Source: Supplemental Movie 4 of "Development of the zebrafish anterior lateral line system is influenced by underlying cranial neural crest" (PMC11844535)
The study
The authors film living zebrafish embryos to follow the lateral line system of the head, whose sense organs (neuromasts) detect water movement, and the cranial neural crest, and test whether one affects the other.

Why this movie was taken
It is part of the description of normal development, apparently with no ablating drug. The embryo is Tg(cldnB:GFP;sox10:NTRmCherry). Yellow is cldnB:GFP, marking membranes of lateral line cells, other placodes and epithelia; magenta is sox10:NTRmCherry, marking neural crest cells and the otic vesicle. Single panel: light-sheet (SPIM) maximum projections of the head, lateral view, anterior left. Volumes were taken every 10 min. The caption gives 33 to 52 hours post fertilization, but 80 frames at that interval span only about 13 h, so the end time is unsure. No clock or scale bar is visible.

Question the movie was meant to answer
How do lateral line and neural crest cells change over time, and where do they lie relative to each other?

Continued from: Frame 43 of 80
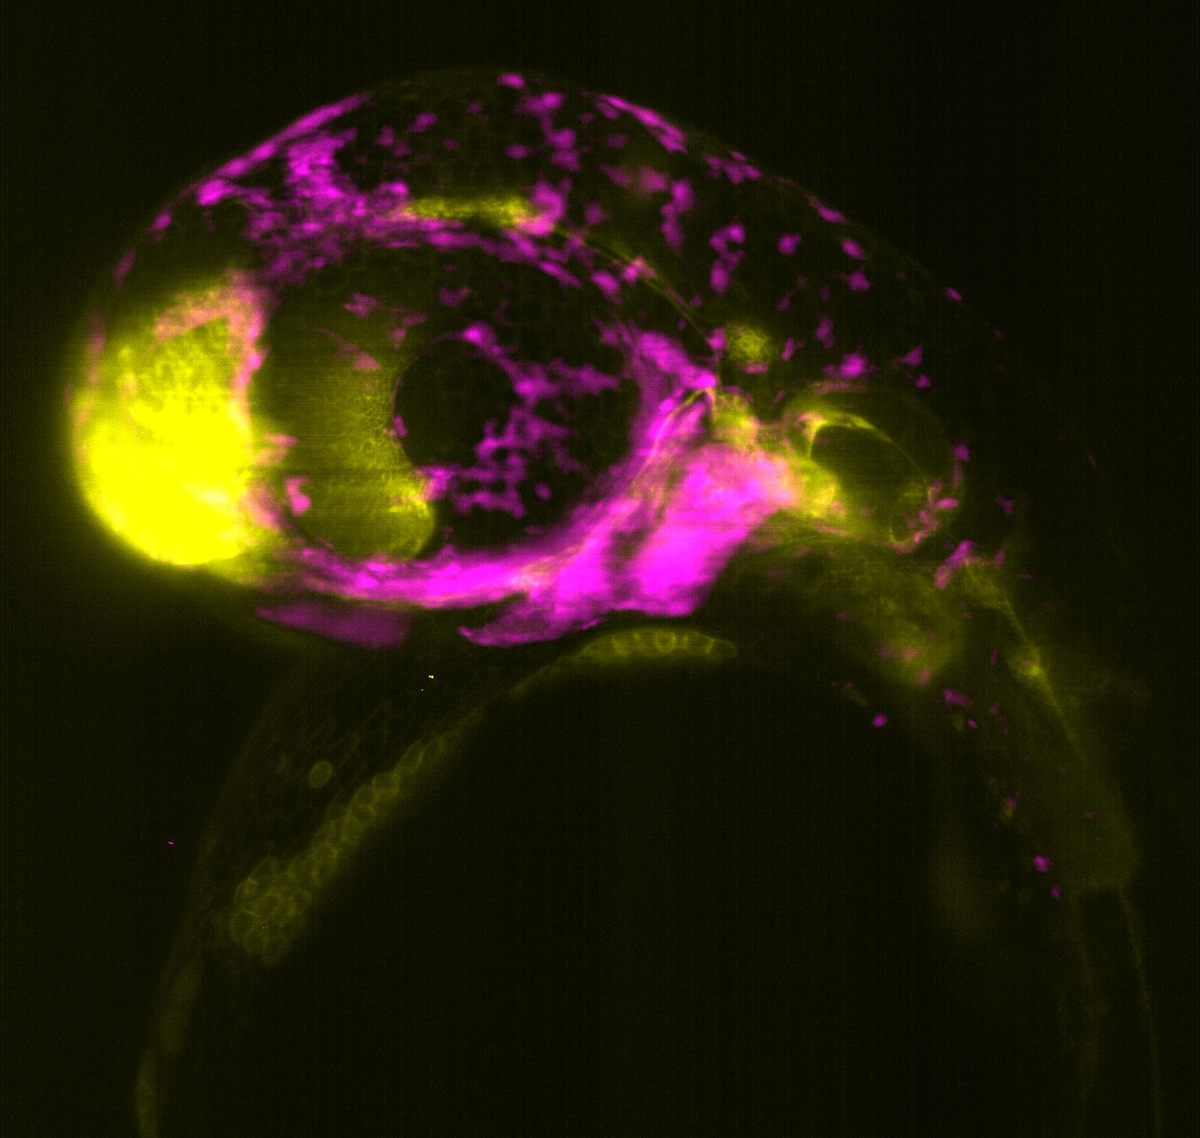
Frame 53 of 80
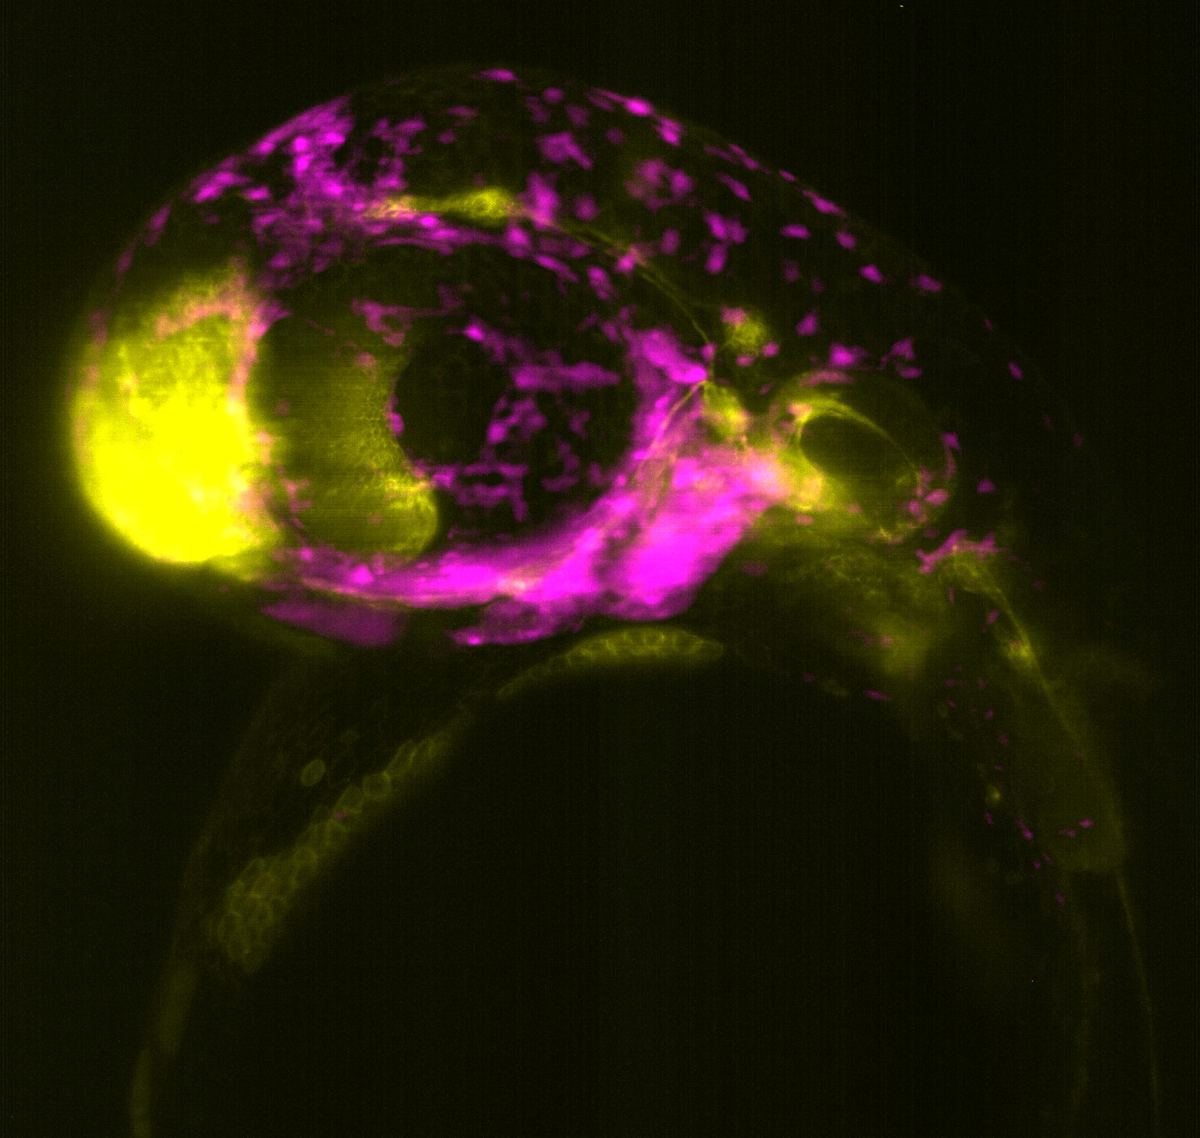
The supraorbital primordium slows further and changes shape as it migrates, which may be the first step toward a neuromast. Over about 100 minutes its leading cells extend forward into the dense crest at the front of the eye, gaining about 8% of the eye's width, and its rear keeps almost the same pace while gathering into a brighter cldnB:GFP cluster. In the posterior lateral line, trailing cells form rosettes before being deposited (PMC10820872); a similar condensation is plausible here, but no rosette or separation is visible and the rear is still travelling. Because the front still advances, the adjoining crest has not blocked it.

The strand behind now runs as two fine lines for much of its length, suggesting nerve as well as connecting cells; a few sox10:NTRmCherry cells along it could be glia. Beneath the eye, the infraorbital group compacts into a bright cldnB:GFP spot within the crest stream, so that branch is also condensing, probably into a neuromast.

Crest over the eye breaks its branched network into straighter, separate chains, so those links were temporary. In the otic vesicle, the cldnB:GFP arch resolves into parallel lines, perhaps as the ear epithelium folds.

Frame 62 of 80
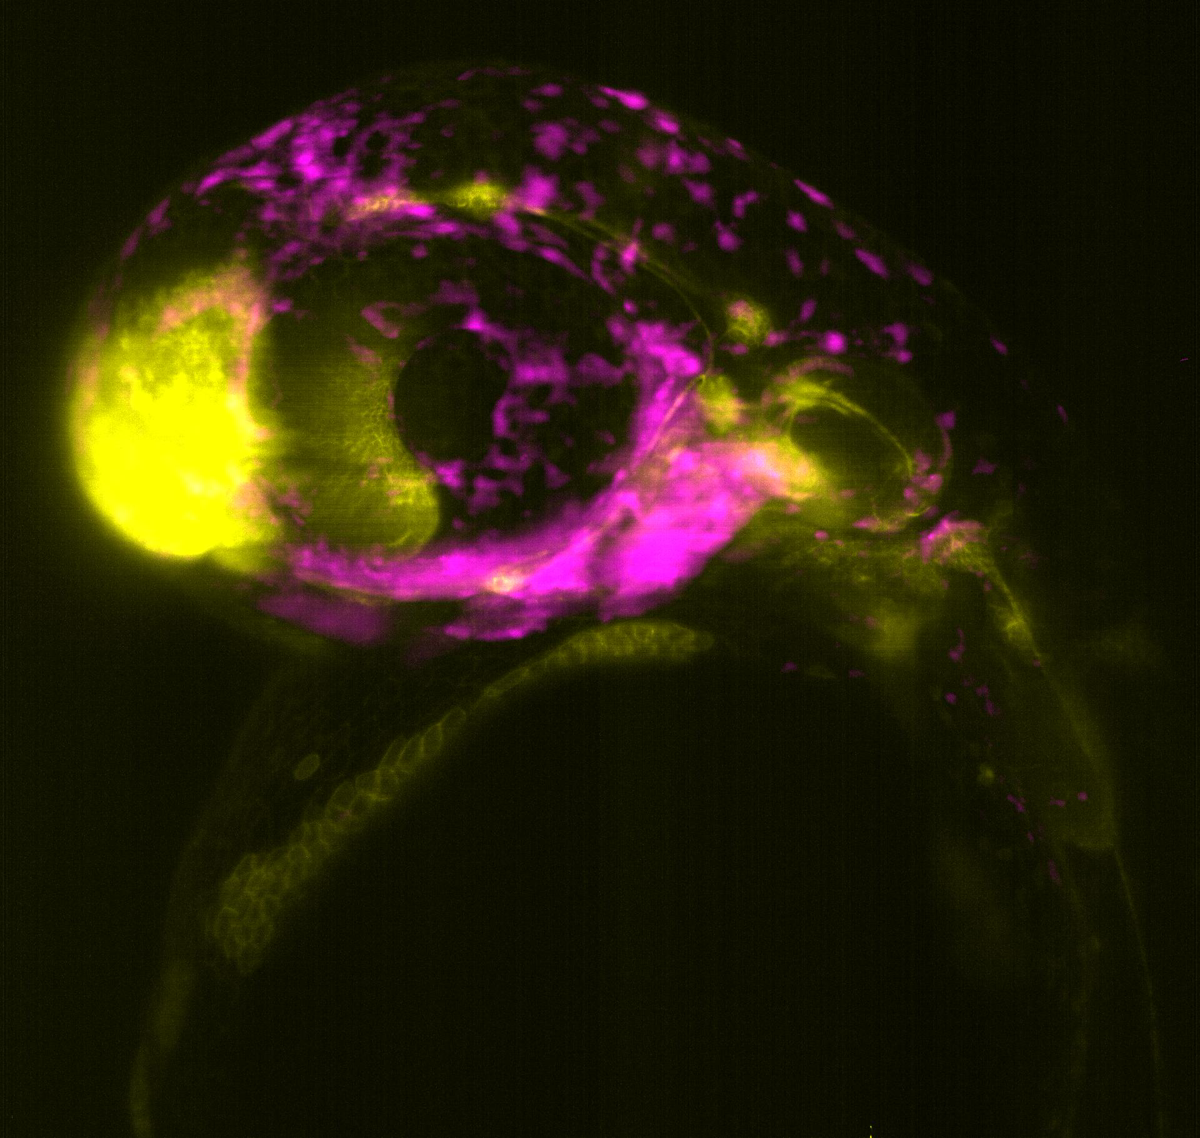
The supraorbital primordium is probably dividing into a trailing cluster and a still-migrating front. Its cldnB:GFP rear now moves little, while the leading group edges forward a few percent of the eye's width into the anterior crest and the bridge between them thins and dims. This strengthens the idea of a forming neuromast, though a link remains and no rosette or hair cell can be identified. Behind it, two fine lines persist along the arch back toward the ear, as expected if nerve and connecting cells run together.

Beneath the eye, the compact infraorbital spot brightens again within the sox10:NTRmCherry stream and shifts slightly forward. Just behind the eye, a second group beside the descending strand narrows from a diffuse speckled patch into a small oval outlined by cldnB:GFP. It lies where the ventral lines begin, so it may be another neuromast, although its identity and depth are uncertain.

Crest over the eye regroups, reconnecting behind the lens while the lower chains break into clumps. The lines arching across the otic vesicle thicken and multiply, in keeping with remodelling of the ear epithelium.

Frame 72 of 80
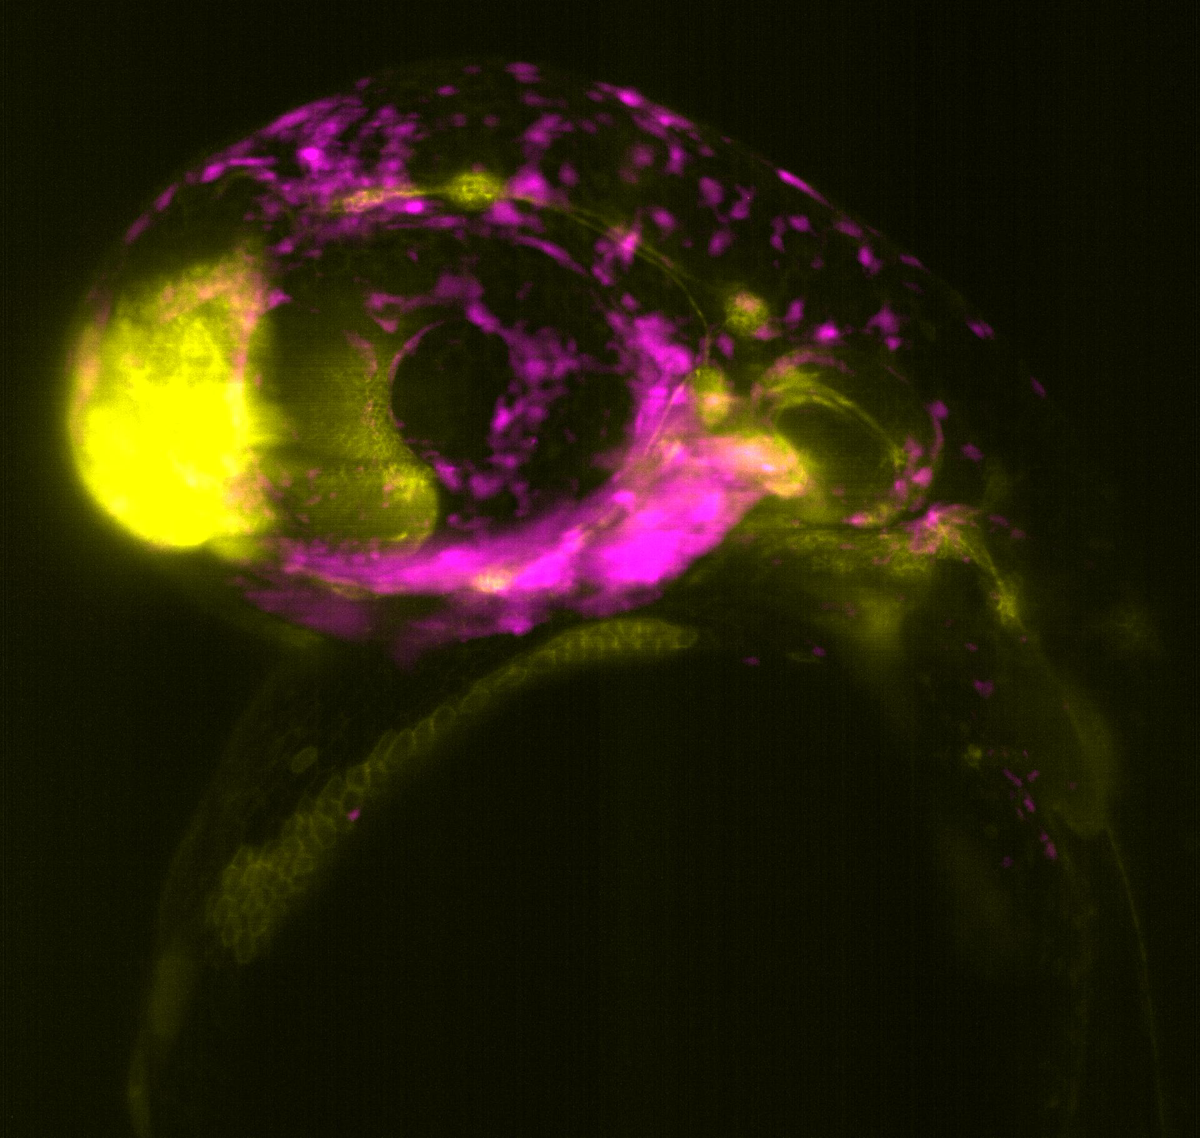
The supraorbital primordium is now probably building a neuromast at its rear while its front makes a last short advance. The trailing cluster changes from a flattened clump to a plumper oval with darker cell bodies outlined by cldnB:GFP. Such packing suggests epithelial rosette assembly, although apical constriction and hair cells cannot be resolved. The leading group gains about 5% of the eye's width within the anterior crest, and a thin bridge still joins the two, as expected if connecting cells remain between neuromasts.

The infraorbital spot stays compact within the crest beneath the eye. Its small forward shift is similar to that of tissue near the ear, so migration is uncertain here. The oval group just behind the eye tightens around a darker centre, another possible neuromast.

Below the infraorbital spot, sox10:NTRmCherry crest fills the gap between the front and rear parts of the lower arch, probably through growth or rearrangement. Over the eye, the branch reaching backward shortens and crest gathers into a thicker chain behind the lens, while thin crest processes line its upper margin, so this mesenchyme is still remodelling.

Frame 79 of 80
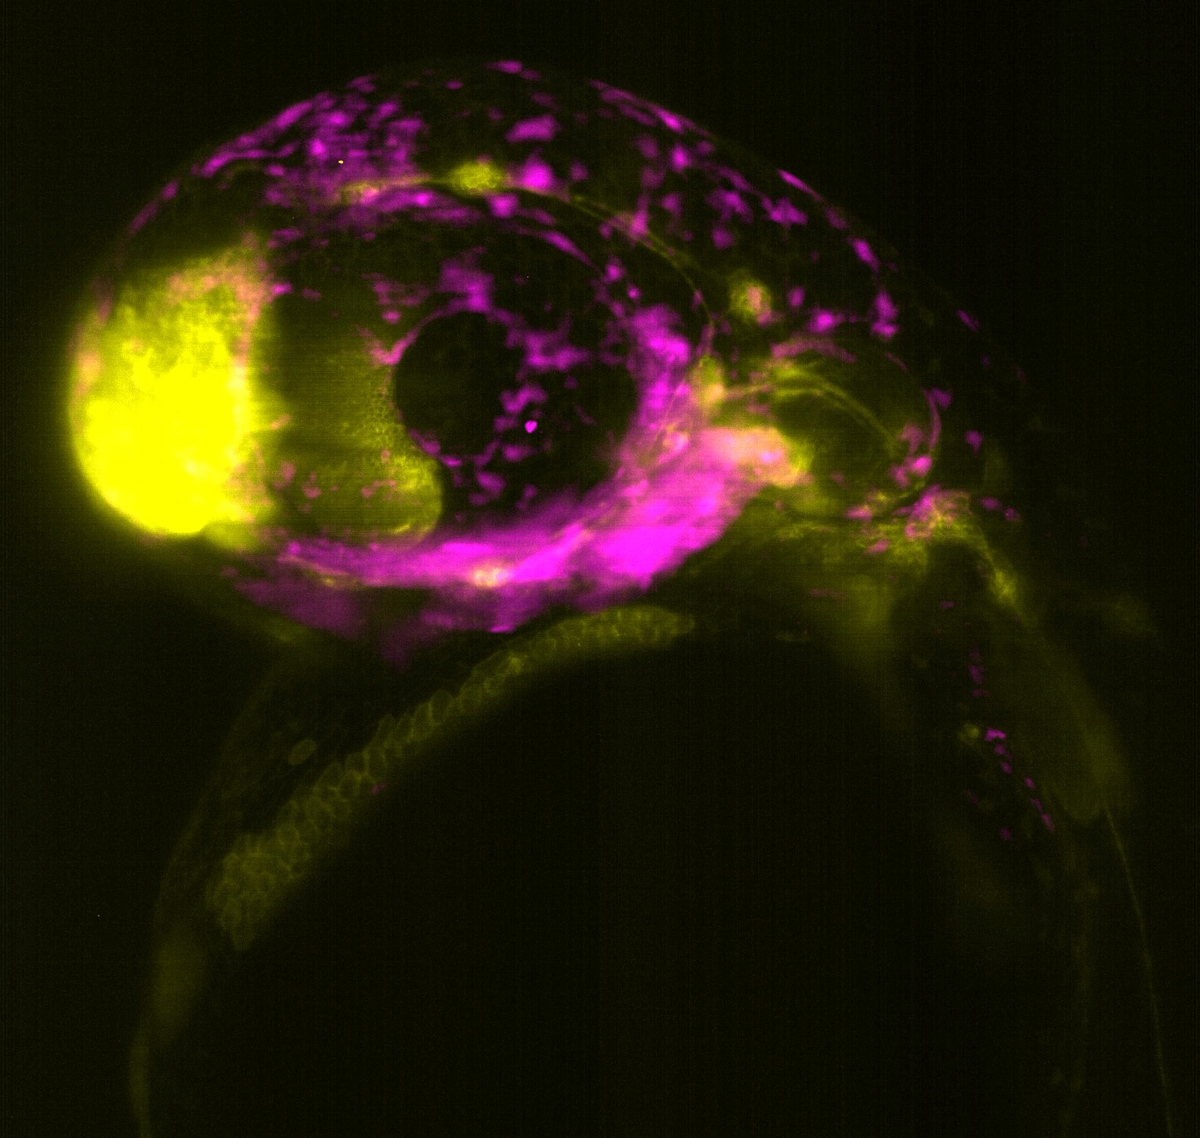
The supraorbital lateral line has largely paused, holding its presumptive neuromast in place. Over about 70 minutes, the compact cldnB:GFP cluster and the leading group shift by similar small amounts with the surrounding head, and the bridge between them persists. This supports a settled rear cluster but shows no further forward migration; rosette organisation and hair cells remain unproven. The infraorbital spot also stays compact and embedded in the crest beneath the eye, so its placement looks stable.

Crest over the eye is still rearranging. The thick sox10:NTRmCherry chain behind the lens breaks into smaller clumps, while cells at the front upper lens margin come together, probably as periocular mesenchyme exchanges contacts. A small, bright, rounded body appears behind the lens only intermittently, in three separate volumes with dim ones between, and at a slightly different place each time. It is therefore not a settled cell; it could be a crest fragment, perhaps carried by a moving phagocyte, or several unrelated pieces. The arch masses barely change. The two tissues therefore remain close neighbours but rearrange at different rates, which does not show that either depends on the other.

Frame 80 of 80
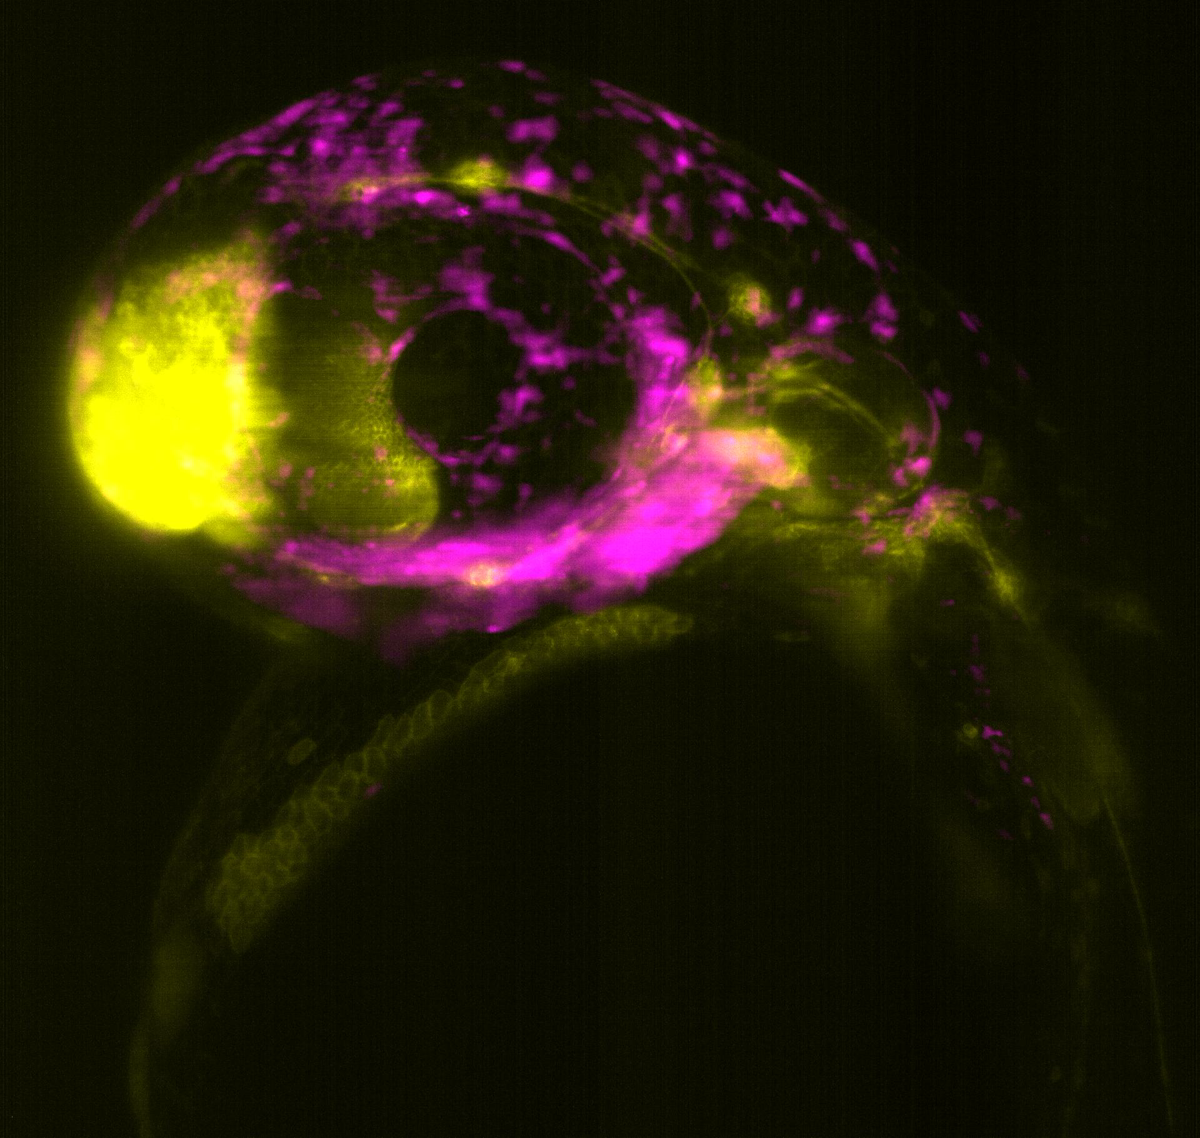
The lateral line stays paused over this last 10 minutes. The presumptive supraorbital neuromast, the leading group and the bridge between them keep their arrangement, as does the infraorbital cell group within the crest beneath the eye. One interval is too short to show that migration has ended, and hair cells remain unproven.

Crest over the eye is still adjusting. sox10:NTRmCherry cells above and behind the lens join into a slightly more continuous chain, probably through small protrusive movements, while the arch masses hold their layout. The bright, rounded body behind the lens is again missing, as in other volumes between its appearances, so its absence does not show that it was cleared. A small bright speck now lies at the dorsal eye rim, but nothing links the two. The sequence ends with both tissues as neighbours, without testing whether either needs the other.

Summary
The anterior lateral line forms as epithelial primordia migrate from beside the ear, trailing strands and leaving cell clusters that may become neuromasts. At about 33 hpf (frame 1), crest already fills the arches and the stream beneath the eye. The supraorbital primordium is then a small cldnB:GFP cluster above and behind the eye, while a probable infraorbital strand already runs beneath the eye, masked by crest. Over about 12 h the supraorbital front advances roughly three quarters of an eye width along the dorsal rim: slowly at first, fastest as it elongates between about 2 and 5 h (frames 14 to 33), then progressively slower. From about 8.7 h (frame 53) its rear nearly stops while the front edges on, and by 11.8 h (frame 72) a compact presumptive neuromast is bridged to a smaller leading group. Both then largely hold place to 13.2 h (about 46 hpf at 10 min per frame). Within the infraorbital strand, a bead of cells visible by frame 23 condenses into a compact bright spot by frames 53 to 62, and a second oval group forms just behind the eye. Meanwhile sox10:NTRmCherry arch tissue extends forward below the eye, and crest over the eye repeatedly rearranges. Rosettes and hair cells are not resolved.

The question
The movie answers this partly. Crest occupies the face, and the infraorbital strand already shares the route beneath the eye, before the supraorbital primordium extends (frame 1). That primordium then advances beside aligned crest (frame 23), reaches dense crest at the front of the eye (frame 43), and ends with its leading group among those cells and its presumptive neuromast beside them (frames 72 and 80). The infraorbital group condenses over or within the crest stream, moving only a little, so most of that branch's outgrowth probably came before filming. The two tissues therefore share routes, but crest rearranges locally rather than moving alongside as one sheet. Maximum projections cannot establish contact or depth, one embryo cannot show consistency, and nothing here tests whether either tissue affects the other.

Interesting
First, the fine supraorbital lines pass in front of the round cldnB:GFP cluster near the ear, which sends only a short branch to them, and join a lower cluster (frames 53 and 72). The lower one may include the ganglion, and the round one may be an otic neuromast, since other work finds these forming at about 1.5 days beside the dorsal primordium (PMC12824826). I am moderately sure; neuronal and hair-cell reporters would separate them.

Second, a cldnB:GFP arch crosses the otic vesicle from frame 1 and becomes thicker and multiple (frames 43 and 72). At about 33 hpf it is probably too early for semicircular canal projections, which other work finds emerging from roughly 40 to 50 hpf (PMC9458858), so the first line may be a fold or edge of the ear wall, with projections perhaps added later. I am unsure; higher-resolution 3D imaging would tell, and inhibiting hyaluronan synthesis could test any true projection.

Third, polygonal epithelial cells over the anterior yolk go from separate patches to a continuous band (frames 1, 23 and 72). They may be hatching gland cells, with reporter expression rising or cells turning into view. I am unsure; a hatching-enzyme marker and cell tracking would tell.

